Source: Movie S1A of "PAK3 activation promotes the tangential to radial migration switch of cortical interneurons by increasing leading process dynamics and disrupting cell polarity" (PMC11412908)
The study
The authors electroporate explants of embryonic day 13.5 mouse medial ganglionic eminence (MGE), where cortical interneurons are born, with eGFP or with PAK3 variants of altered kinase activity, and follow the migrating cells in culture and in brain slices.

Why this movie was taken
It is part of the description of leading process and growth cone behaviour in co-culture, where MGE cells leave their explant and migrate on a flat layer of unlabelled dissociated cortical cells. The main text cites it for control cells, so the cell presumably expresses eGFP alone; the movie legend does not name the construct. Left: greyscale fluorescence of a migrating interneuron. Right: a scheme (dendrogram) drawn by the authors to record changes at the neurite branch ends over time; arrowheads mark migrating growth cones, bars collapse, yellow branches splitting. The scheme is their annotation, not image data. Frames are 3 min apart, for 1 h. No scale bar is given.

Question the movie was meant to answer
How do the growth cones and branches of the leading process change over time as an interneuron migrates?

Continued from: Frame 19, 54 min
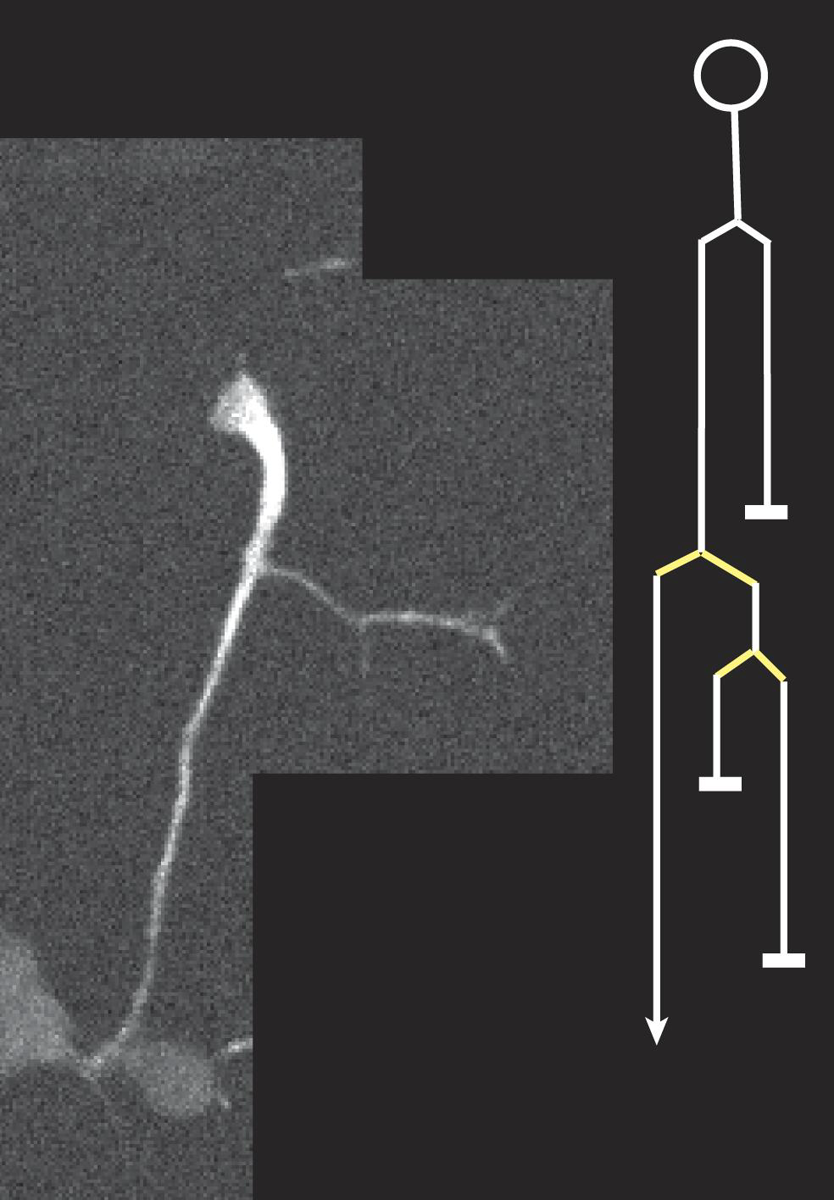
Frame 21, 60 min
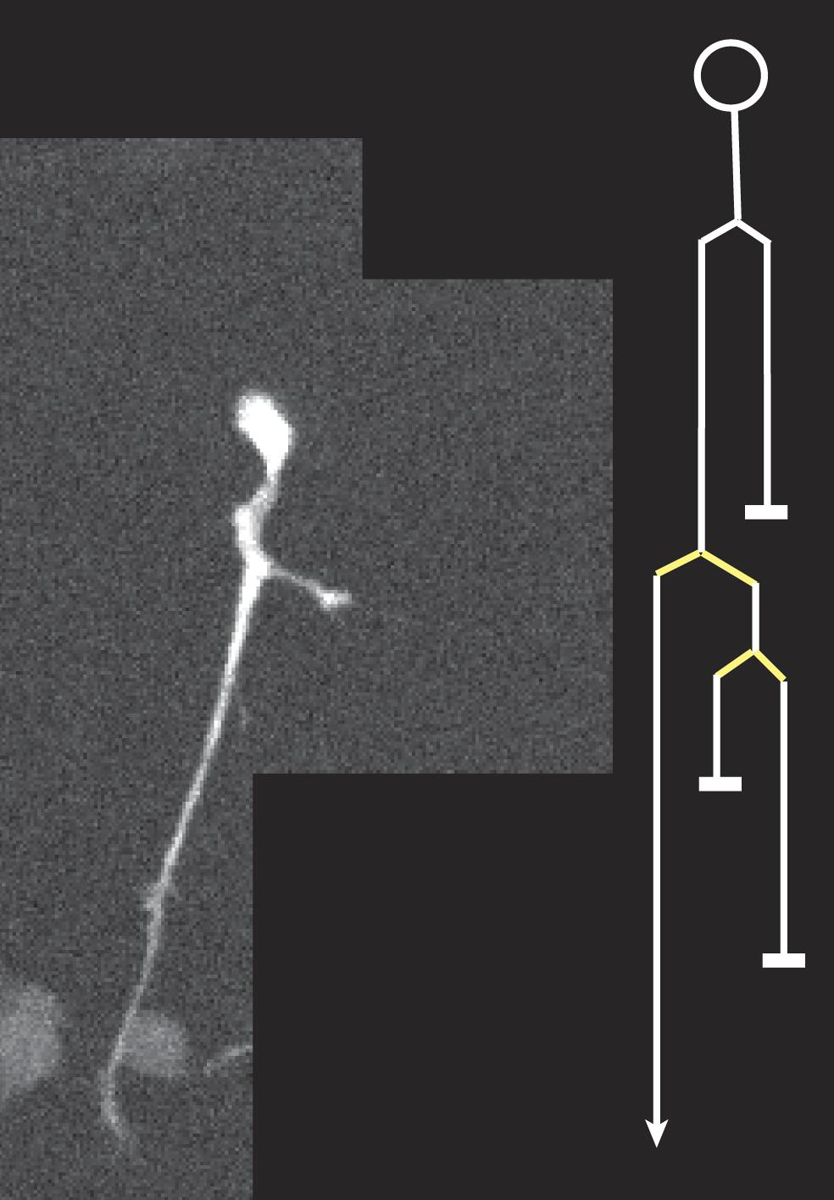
The interneuron rapidly withdraws its side branch and is left with one leading branch. The side branch thins behind a bright distal bead at 57 min but stays long, then shortens to a knobbed stub by 60 min, losing more than half its length in 3 min and taking the regrown thread with it. This slow-then-fast course suggests that its adhesions let go and contraction or loss of microtubule support then took over; it is not yet fully eliminated.

The leading tip passes between the neighbouring cells by 57 min, with a sideways and a forward arm. Only the forward arm remains at 60 min, so the unscored fork was transient. The tip itself reaches hardly farther at 60 than at 57 min, although the authors score it as migrating, so the cell may spend this step choosing between arms rather than advancing. Small spikes on the shaft show that protrusion continues behind the tip.

The soma draws in its dim rear and becomes compact and bright, but gains only a short distance. Its fourth jump is therefore incomplete: a narrow neck now separates the soma from a swelling just behind the fork, probably preparing the next nuclear advance.

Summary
The interneuron steers by making and discarding branches. Growth cones split or collapse at the tips, and the soma follows in bursts. It began with two main branches (0 min). The initially thinner one split by 9 min, while its longer sibling collapsed from about 6 min and was a stub by 27 min. The soma jumped by 3-6 min and again at 15-18 min, then drew in its rear and parked at the old fork. One daughter split again by 24-27 min, giving three tips. The soma advanced again at 36 min. The weakest tip recovered briefly, then collapsed at 39 min. The older daughter came into line with the main shaft by 42-45 min and turned between neighbouring cells at 48-54 min, while the side branch collapsed by 54 min and was a short stub by 60 min. One leading tip then remained, with little further reach from 57 min, and a fourth soma jump was incomplete. Actin protrusion, microtubule support and actomyosin contraction probably drive these steps, but none was labelled.

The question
In this cell the growth cones alternate between spreading, narrowing, advancing, splitting and collapsing. The branches compete until one remains dominant. The authors' scheme at 60 min records two splits after the starting fork, three collapses and one surviving tip, and the images largely agree (9, 18, 27, 33, 45, 54 and 60 min). Two splits in an hour is close to the 1.8 per hour reported for control MGE interneurons in a similar co-culture (PMC7642122). Two unscored forks, at 33 and 57 min, were transient. The movie answers the question clearly for this cell's sequence of events, but only partly in general: it is one presumed control cell followed for an hour, with 3 min gaps, overlapping neighbours and a last branch not fully withdrawn. It says nothing directly about PAK3.

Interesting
1. Growth cones collapse before the soma reaches their fork, at 6-9 min and again by 54 min. Branch choice may therefore be made at the tips rather than by the arriving nucleus. I am moderately sure. Blocking soma advance by local myosin inhibition at the rear should leave selection intact.

2. Surviving shafts brighten about twofold or more as rivals fade (9-27 and 36-45 min), and a collapsed thread recovered at 30-33 min before failing. Branches may compete for microtubules or cytoplasm. The brightness change is clear but the cause is a guess. EB3 imaging, a membrane marker and laser cutting of one branch would test it.

3. The neighbour's crossing process had already shortened on one side by 27 min, extended again by 36 min, lost that side by 45 min and is absent at 60 min. The neighbour's bright swelling left along the other side by 15 min, so this could be its trailing process withdrawing, or a response to contact with the soma that reached it at about 18 min. I am unsure. Comparing crossed and uncrossed processes, with the two cells labelled differently, would help.

